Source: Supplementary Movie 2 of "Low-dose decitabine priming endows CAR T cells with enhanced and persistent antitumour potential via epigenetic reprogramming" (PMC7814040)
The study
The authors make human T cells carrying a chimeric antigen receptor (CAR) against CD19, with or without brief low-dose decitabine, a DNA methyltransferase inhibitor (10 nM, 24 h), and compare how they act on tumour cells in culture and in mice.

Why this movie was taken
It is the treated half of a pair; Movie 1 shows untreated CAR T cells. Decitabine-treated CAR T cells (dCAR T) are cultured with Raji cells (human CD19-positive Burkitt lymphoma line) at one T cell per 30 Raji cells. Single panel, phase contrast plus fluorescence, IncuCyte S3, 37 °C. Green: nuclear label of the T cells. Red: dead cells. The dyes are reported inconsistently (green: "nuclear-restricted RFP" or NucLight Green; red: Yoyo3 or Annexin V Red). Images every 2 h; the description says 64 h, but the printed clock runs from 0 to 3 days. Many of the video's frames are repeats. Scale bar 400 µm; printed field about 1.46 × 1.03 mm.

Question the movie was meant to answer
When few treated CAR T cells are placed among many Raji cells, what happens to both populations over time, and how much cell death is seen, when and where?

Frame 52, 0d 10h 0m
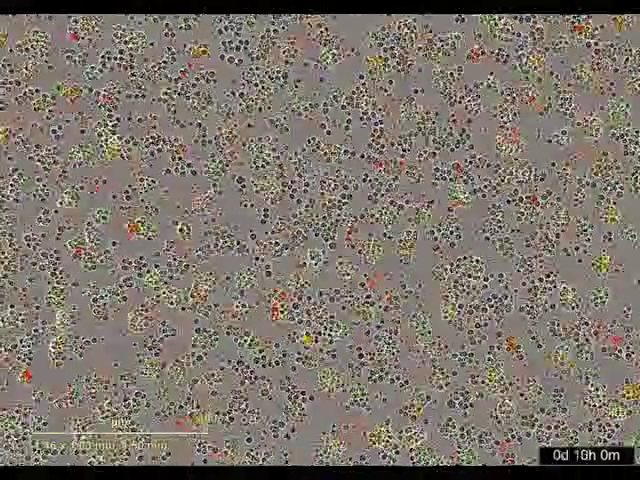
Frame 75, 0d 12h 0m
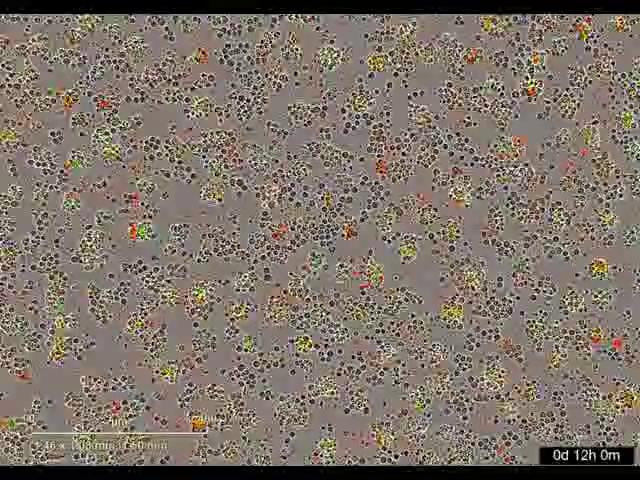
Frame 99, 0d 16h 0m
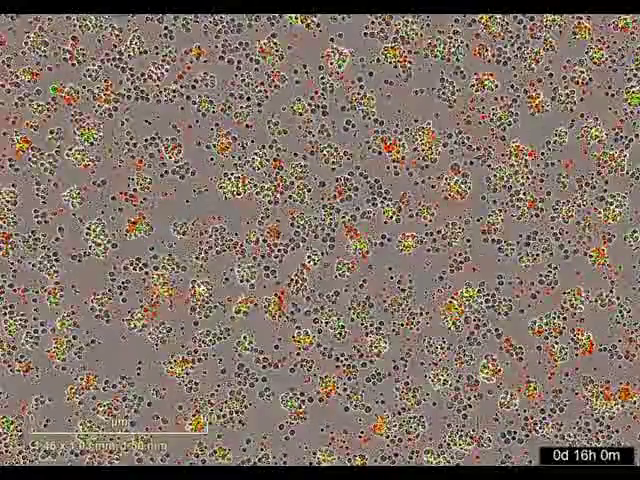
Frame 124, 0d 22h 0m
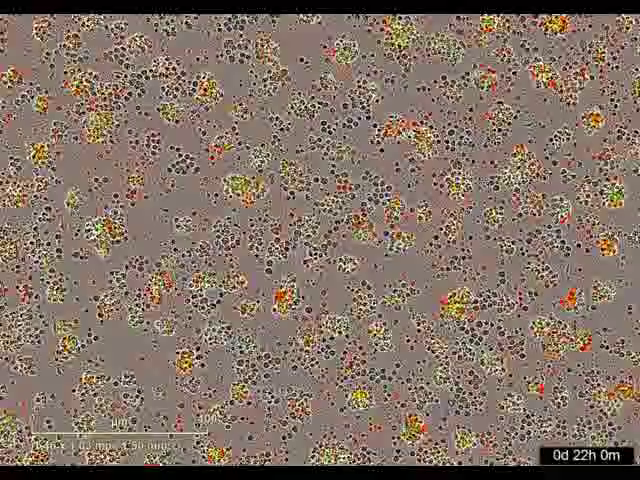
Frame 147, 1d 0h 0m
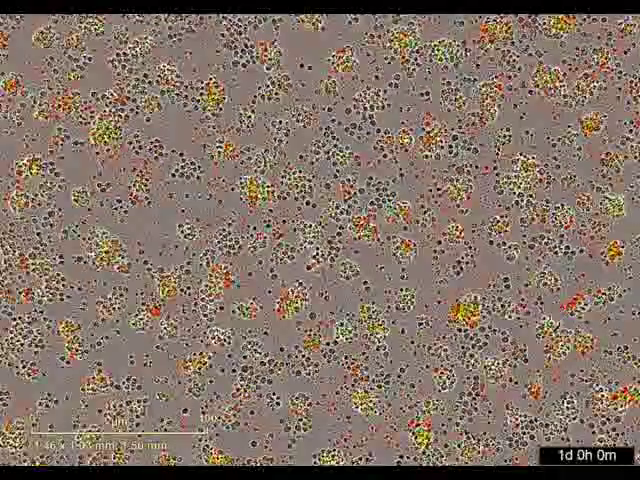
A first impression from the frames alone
Aggregates coarsen by repeated merging and rounding, like a cohesive tissue or liquid, only in the treated well. The frames show small groups becoming clusters of tens of cells by 10 h, then fewer, larger rounded masses by 3 d, by touching, elongating and compacting. The notes report loose, flat Raji patches with untreated CAR T cells over the same hours. Raji cells can adhere homotypically through LFA-1/ICAM-1, and T cells can bridge targets. I infer that a small treated T-cell population changes the cohesion of the whole tumour culture, through bridging, cytokine-raised adhesion molecules or sticky material from dead cells. Clusters may concentrate T cells with targets (helping serial killing) or tie them up. If cohesion is a decitabine effect rather than a by-product of killing, it would be a distinct T-cell property. The seeding differed between wells and there is one field of each.

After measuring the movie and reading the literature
Cell clumps coarsen, but treatment labels conflict
In the one film labelled as drug-treated CAR T cells, small clumps of tumour and T cells become fewer and larger over three days, but the paper's own figure shows the same clumping in the row labelled untreated, so these images cannot show that treatment causes it.

Two limits come first. No well here separates a drug effect from killing, seeding or T-cell number, and the paper's own figure contradicts the movie labels. Fig. 3b shows large red masses on a cleared field in the row labelled CAR T and an even lawn in the row labelled dCAR T, the reverse of the movies. The lysis curves at 1:30 fit the movie labels, so the figure rows are probably swapped, but the files cannot settle it. 'Only in the treated well' is therefore not supported.

What is seen in Movie 2 is real. Lymphoma cells seeded evenly with a few CAR T cells gather into compact masses, which number 64 at 28 h and 31 at 72 h. Their area-weighted mean size rises from 2906 to 9251 µm², and the correlation length of the field doubles from 27 to 55 µm. The late trend survives four fixed thresholds and a relative one. Movie 1 does not coarsen: its lawn grows from 3110 to 4534 objects and its correlation length ends at 34 µm. That is one movie of two.

How the masses coarsen is mixed. One closely inspected pair fuses and rounds between 56 and 62 h (axis ratio 0.53 to 0.95), after an earlier contact that came apart. Of 53-58 masses followed from 46 to 72 h, 15-16 vanish, and 9-10 of 23-27 final masses collect several predecessors. Roundness across the field does not rise, and the largest mass stays angular. The liquid comparison suits one event.

The best reading is ordinary clustering of activated T cells with their targets, exposed where killing clears the surroundings. Small labelled knots can be seen by eye in Movie 1 at 40-48 h, though they hardly register in a contrast-normalised count. Clearing alone is not enough: at 16 h object counts are similar (2985 and 3121) but bright masses number 36 and 4. Against an early difference, cell spacing is not more uneven in Movie 2 until about 24 h. Stronger activation or more active T cells would explain the onset; neither was tested, nor were adhesion or debris.

Lymphocyte clustering through LFA-1/ICAM-1 and mutual recruitment of CAR T cells are known. The paper's text discusses killing only, while Fig. 3b shows the masses; no supplementary legend describes an image of this co-culture. What is left is a time course in one movie. The useful next step is confirmation of the labels by the authors, then density-matched replicates with Raji alone, CD19-negative Raji and LFA-1 blockade.

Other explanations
1. Decitabine gives T cells a distinct cohesion property (first reader): about 8%. For: Movie 2 has more bright masses in all 29 frames from 16 h, before or without large count differences at first. Against: of two labelled image pairs (movies, Fig. 3b), one shows it in the treated and one in the untreated label; killing and activation differ too; cell spacing is not more uneven early.

2. Sticky material from dying cells or passive sweeping of debris: about 10%. For: late masses are strongly red-orange and objects shrink. Against: masses are present by 16 h while the field is full of intact cells.

3. Well, seeding or T-cell number difference: about 10%. For: Movie 1 starts uneven (spacing unevenness 1.25 vs 0.75 at 2 h) and at 3110 vs 3514 objects; true T-cell number unknown (90 vs 110 green objects at 2 h). Against: a comparable pair of outcomes appears in Fig. 3b.

4. Compression or segmentation artefact as the whole cause: under 2%. Coarsening holds at four fixed thresholds, a relative threshold and by eye, though blocky coding spoils shape measures.

5. Liquid-like coalescence with tissue surface tension as a general description: 1 closely inspected fusion fits for 6 h; the absence of a rounding trend and the angular largest mass count against it. This describes the process and does not compete for the cause.

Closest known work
Nearest for the phenotype: PMC7814040 (source, opened): Fig. 3b shows the masses without comment; no analysis of size or fusion, and the labels conflict.

Nearest outside it: PMC6143661 (opened, passages): activated mouse CD8 T cells aggregate, and anti-ICAM-1 or anti-LFA-1 reduces this in culture. Same: activation-linked lymphocyte clustering. Differs: T-T clusters, mouse cells; not mixed CAR T-Raji masses and not, in the passages read, coarsening over days.

PMC7669268 (opened, passages): cytotoxic T cells, including human CAR T cells, recruit one another to targets by homotypic signalling, partly through CCL3/CCL4. Same: collective gathering at targets. Differs: preformed tumouroids; tumour cells are not gathered from suspension.

PMC9433104 (abstract only): CD2-CD58 and CD19 CAR T function in nanowells; related adhesion axis.

Left as new: only the time course of coarsening (fewer, larger masses; correlation length 27 to 55 µm) in one movie. Searches were few and covered titles and abstracts only. That activated T cells clump with suspension targets is established laboratory knowledge.

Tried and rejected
A local-texture map could not separate masses from a crowded lawn. Green pixel counts failed because video chroma is weak; a looser count works only at 0-2 h, so T-cell growth is not claimed. The fixed threshold finds 35 non-compact areas (solidity 0.59) at 0 h because that image is sharper, so 0 h is excluded. My first reading, '51 vs 7 masses at 16 h', was too bold: the same count is 36 vs 37 at 24 h, because frame contrast changes; I replaced it with contrast-normalised counts, which keep an early difference, and a cell-spacing test, which does not. The relative threshold loses power in a dense lawn, so its zeros in late Movie 1 do not prove that knots are absent. Frame-to-frame merge counts (23 vs 16 splits) were too noisy and were replaced by fate tracking. Two-hour gaps and frame shifts make motion analysis unsafe.

